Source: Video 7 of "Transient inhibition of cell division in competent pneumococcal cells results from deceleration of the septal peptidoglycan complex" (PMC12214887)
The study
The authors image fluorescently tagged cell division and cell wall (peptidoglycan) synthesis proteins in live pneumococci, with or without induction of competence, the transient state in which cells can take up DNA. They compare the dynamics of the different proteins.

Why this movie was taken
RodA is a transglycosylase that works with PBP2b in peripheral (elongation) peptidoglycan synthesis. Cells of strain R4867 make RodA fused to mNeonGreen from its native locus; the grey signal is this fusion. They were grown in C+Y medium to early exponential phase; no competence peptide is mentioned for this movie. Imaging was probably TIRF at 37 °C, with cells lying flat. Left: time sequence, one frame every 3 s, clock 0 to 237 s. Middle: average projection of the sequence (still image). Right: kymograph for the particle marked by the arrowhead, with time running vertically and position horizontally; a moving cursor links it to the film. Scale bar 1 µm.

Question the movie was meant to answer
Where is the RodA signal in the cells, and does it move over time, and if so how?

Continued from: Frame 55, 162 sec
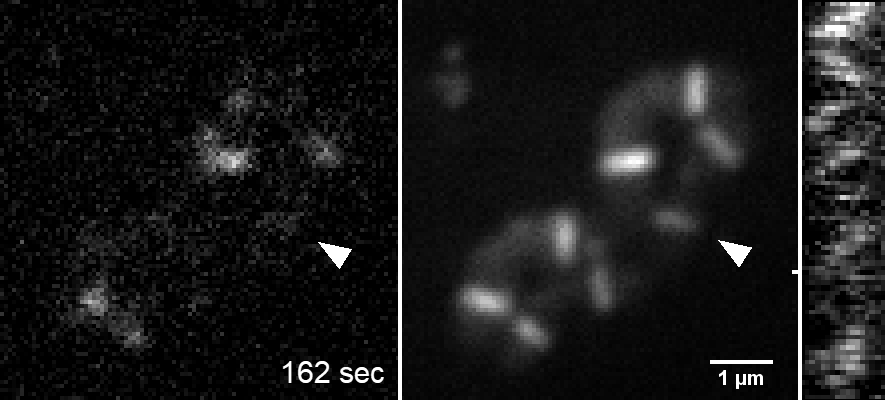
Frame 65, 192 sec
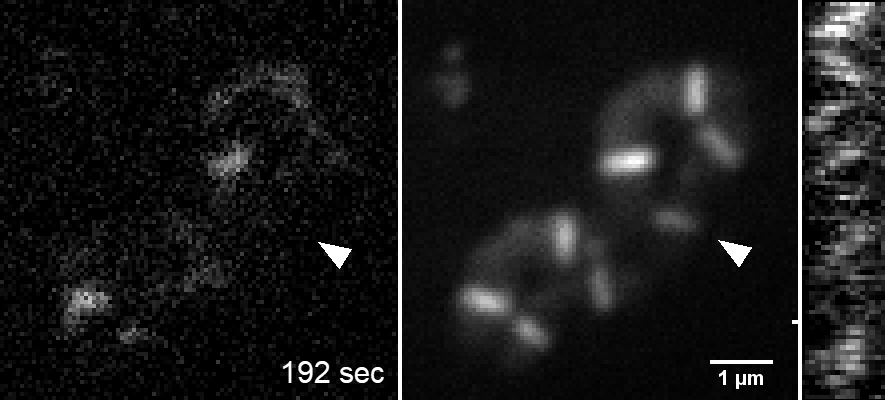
The marked cell's division zone goes without a new run in this interval. A weak patch appears at 165 s toward the end away from the arrowhead and is gone by 168 s; from then to 192 s the band holds only scattered signal, and the kymograph is mostly dark over these rows. This zone probably retains no stably bound RodA for now, though with few molecules, bleaching or blinking could hide some. RodA still binds in neighbouring zones, so the pool is not exhausted.

In the lower group's zone nearest the marked cell, RodA gathers weakly by 177 s and is compact at 183 and 186 s. It creeps about 0.1 µm along its band between 180 and 189 s, roughly 12 nm/s. That is about half the pace of the earlier runs, so this is RodA that is bound and either slowly travelling or drifting within error. By 192 s only a diffuse streak remains, as release would give.

The uppermost zone keeps RodA until 186 s, then loses its patch as RodA outlines the adjoining membrane arc at 192 s, a clear sign of exchange with the membrane pool. The brightest zone stays occupied throughout, its RodA spreading and condensing without net travel.

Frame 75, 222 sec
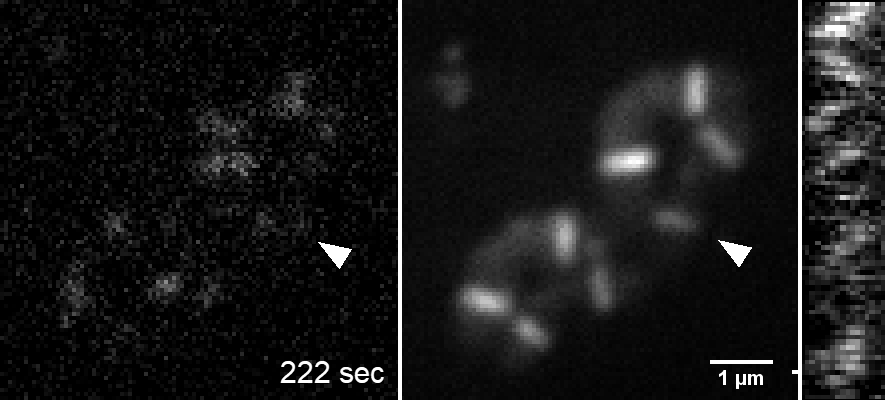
RodA docks at the marked cell's midcell zone again, but without a clear new run. A small spot appears near mid-band at 198 s and is diffuse at 201 s. RodA is compact there again at 204 and 207 s, stretches toward the arrowhead from 210 s, and is weak by 222 s. From 207 to 219 s its brightest part shows no net movement, whereas 20 nm/s would give over 0.2 µm. The kymograph likewise shows a broad patch rather than a clean slant, suggesting binding with little or no sustained synthesis, or overlapping arrivals.

A larger share of RodA now lies outside the zones, mainly because several zones have lost RodA while the membrane signal has hardly changed. In the upper group's brightest zone it spills onto the adjoining arc by 216 s, leaving separate zone and arc pools at 222 s. In the lower group, signal recurs at one place on the arc from 207 to 222 s, while another compact patch sits about 0.5 µm from the nearest zone at 222 s. These are probably slowed or transient membrane RodA; the average shows no band at either place.

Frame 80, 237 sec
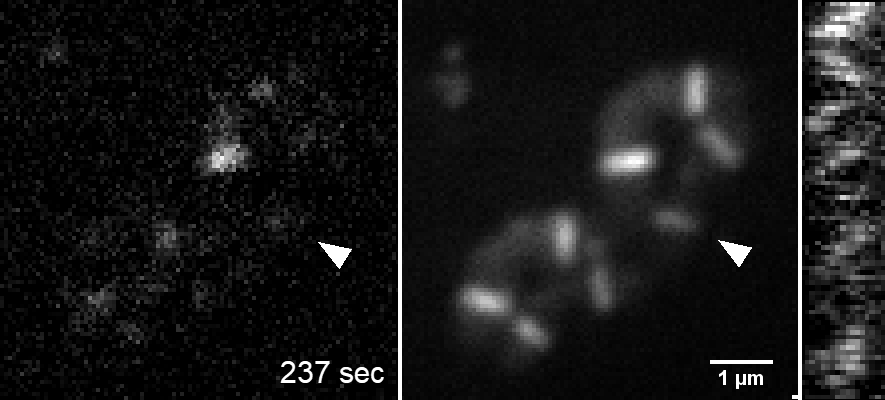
RodA in the upper group's brightest zone draws on the membrane pool to the end. It fills the zone by 228 s, then a large cloud appears on the adjoining arc at 234 s. By 237 s this shrinks to a faint tail as the zone brightens, the expected pattern for recapture, though movement between them was not tracked. In the lower group, the off-zone patch is gone by 225 s, supporting transient membrane RodA. One zone there acquires a patch by 228 s that stays within about 0.1 µm through 237 s, bound but not travelling.

In the marked cell, a weak spot shifts about 0.3 µm toward the arrowhead over 222 to 228 s, then vanishes. At roughly 50 nm/s, mostly in one step, re-docking is likelier than a sixth run.

Overall, RodA concentrates at midcell while exchanging with a mobile membrane pool. Some molecules make short runs near 20 to 30 nm/s in either direction, probably during synthesis, which this movie does not measure; others dock without travelling.

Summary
RodA polymerises glycan strands for peripheral wall growth at midcell, from other work. Here it concentrates in short bands about 0.7 to 0.9 µm long, probably division zones seen from below by TIRF, with a weaker membrane pool on the arcs between them. Most zones are reoccupied through the movie while their occupants change within seconds, and each zone gains and loses RodA independently of the others. Some losses coincide with gains on the adjoining membrane and some refills with losses (upper group, 21 to 24 s and 234 to 237 s), suggesting release and recapture, although zone and arc signals do not mirror each other overall.

In the marked cell, RodA docks and makes short runs of about 0.3 µm. The cleanest are 60 to 75 s (about 21 nm/s) and 90 to 102 s (about 30 nm/s), toward the arrowhead; 30 to 45 s runs the other way at about 20 nm/s, with some wobble. Movements before 21 s and at 135 to 153 s are uneven and may be re-docking. Later docking (111 to 117 s, 198 to 219 s) brings no clear travel. Similar slow runs occur in the lower group (one zone at 21 to 33 s, another at 75 to 93 s). Signal falls by roughly 40% by 237 s, probably partly from bleaching, although the brightest zone stays occupied.

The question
RodA is densest at midcell, as the average projection shows, but a substantial share, very roughly a quarter to a half of the cell signal depending on where the zone edge is drawn, lies on the surrounding membrane. It does move, in two ways: some RodA travels slowly and directionally along the division zone, and other RodA redistributes much faster, probably by diffusion and exchange. Slow movement is best supported at 60 to 75 and 90 to 102 s in the marked cell and in two lower zones, and less cleanly at 30 to 45 s; the marked-cell runs match slanted kymograph streaks running in both directions. The movie therefore answers location clearly and movement partly. Three-second sampling, noise and few fluorophores prevent secure tracking of single molecules, measurement of the travelling fraction, or proof that moving RodA is synthesising wall. Speed does not settle it: in other work septal synthases average about 22 nm/s and FtsZ treadmills at about 32 nm/s (PMC6386697), and these runs span both.

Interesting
First, successive runs in one zone go opposite ways (marked cell, 30 to 45 s versus 60 to 75 s; the lowest lower zone, 21 to 33 s versus a less compact shift at 81 to 93 s). Direction may be set when each complex engages the wall. Confidence is moderate from so few runs; single-molecule tracking in vertically oriented cells would test independence and reveal reversals.

Second, some RodA stays bound with little or no travel (a lower zone, 108 to 123 s, under 10 nm/s; the zone nearest the marked cell, 69 to 87 s). It may be inactive, awaiting substrate or PBP2b, or be several molecules moving oppositely. Confidence is low to moderate. In other work, blocking septal crosslinking with methicillin nearly stopped PBP2x but not FtsZ (PMC6386697). Catalytically dead RodA, PBP2b depletion or limited lipid II should likewise change RodA's stationary and moving fractions if activity drives its movement.

Third, zones differ in occupancy: the brightest upper zone is occupied almost throughout, the marked one is nearly empty from 168 to 192 s, and a lower zone is nearly empty from about 180 to 222 s before refilling. This could reflect division stage, or simply focus and cell tilt. Confidence is low. Two-colour imaging with FtsZ and a pulse of fluorescent D-amino acid would relate RodA occupancy to stage and synthesis.

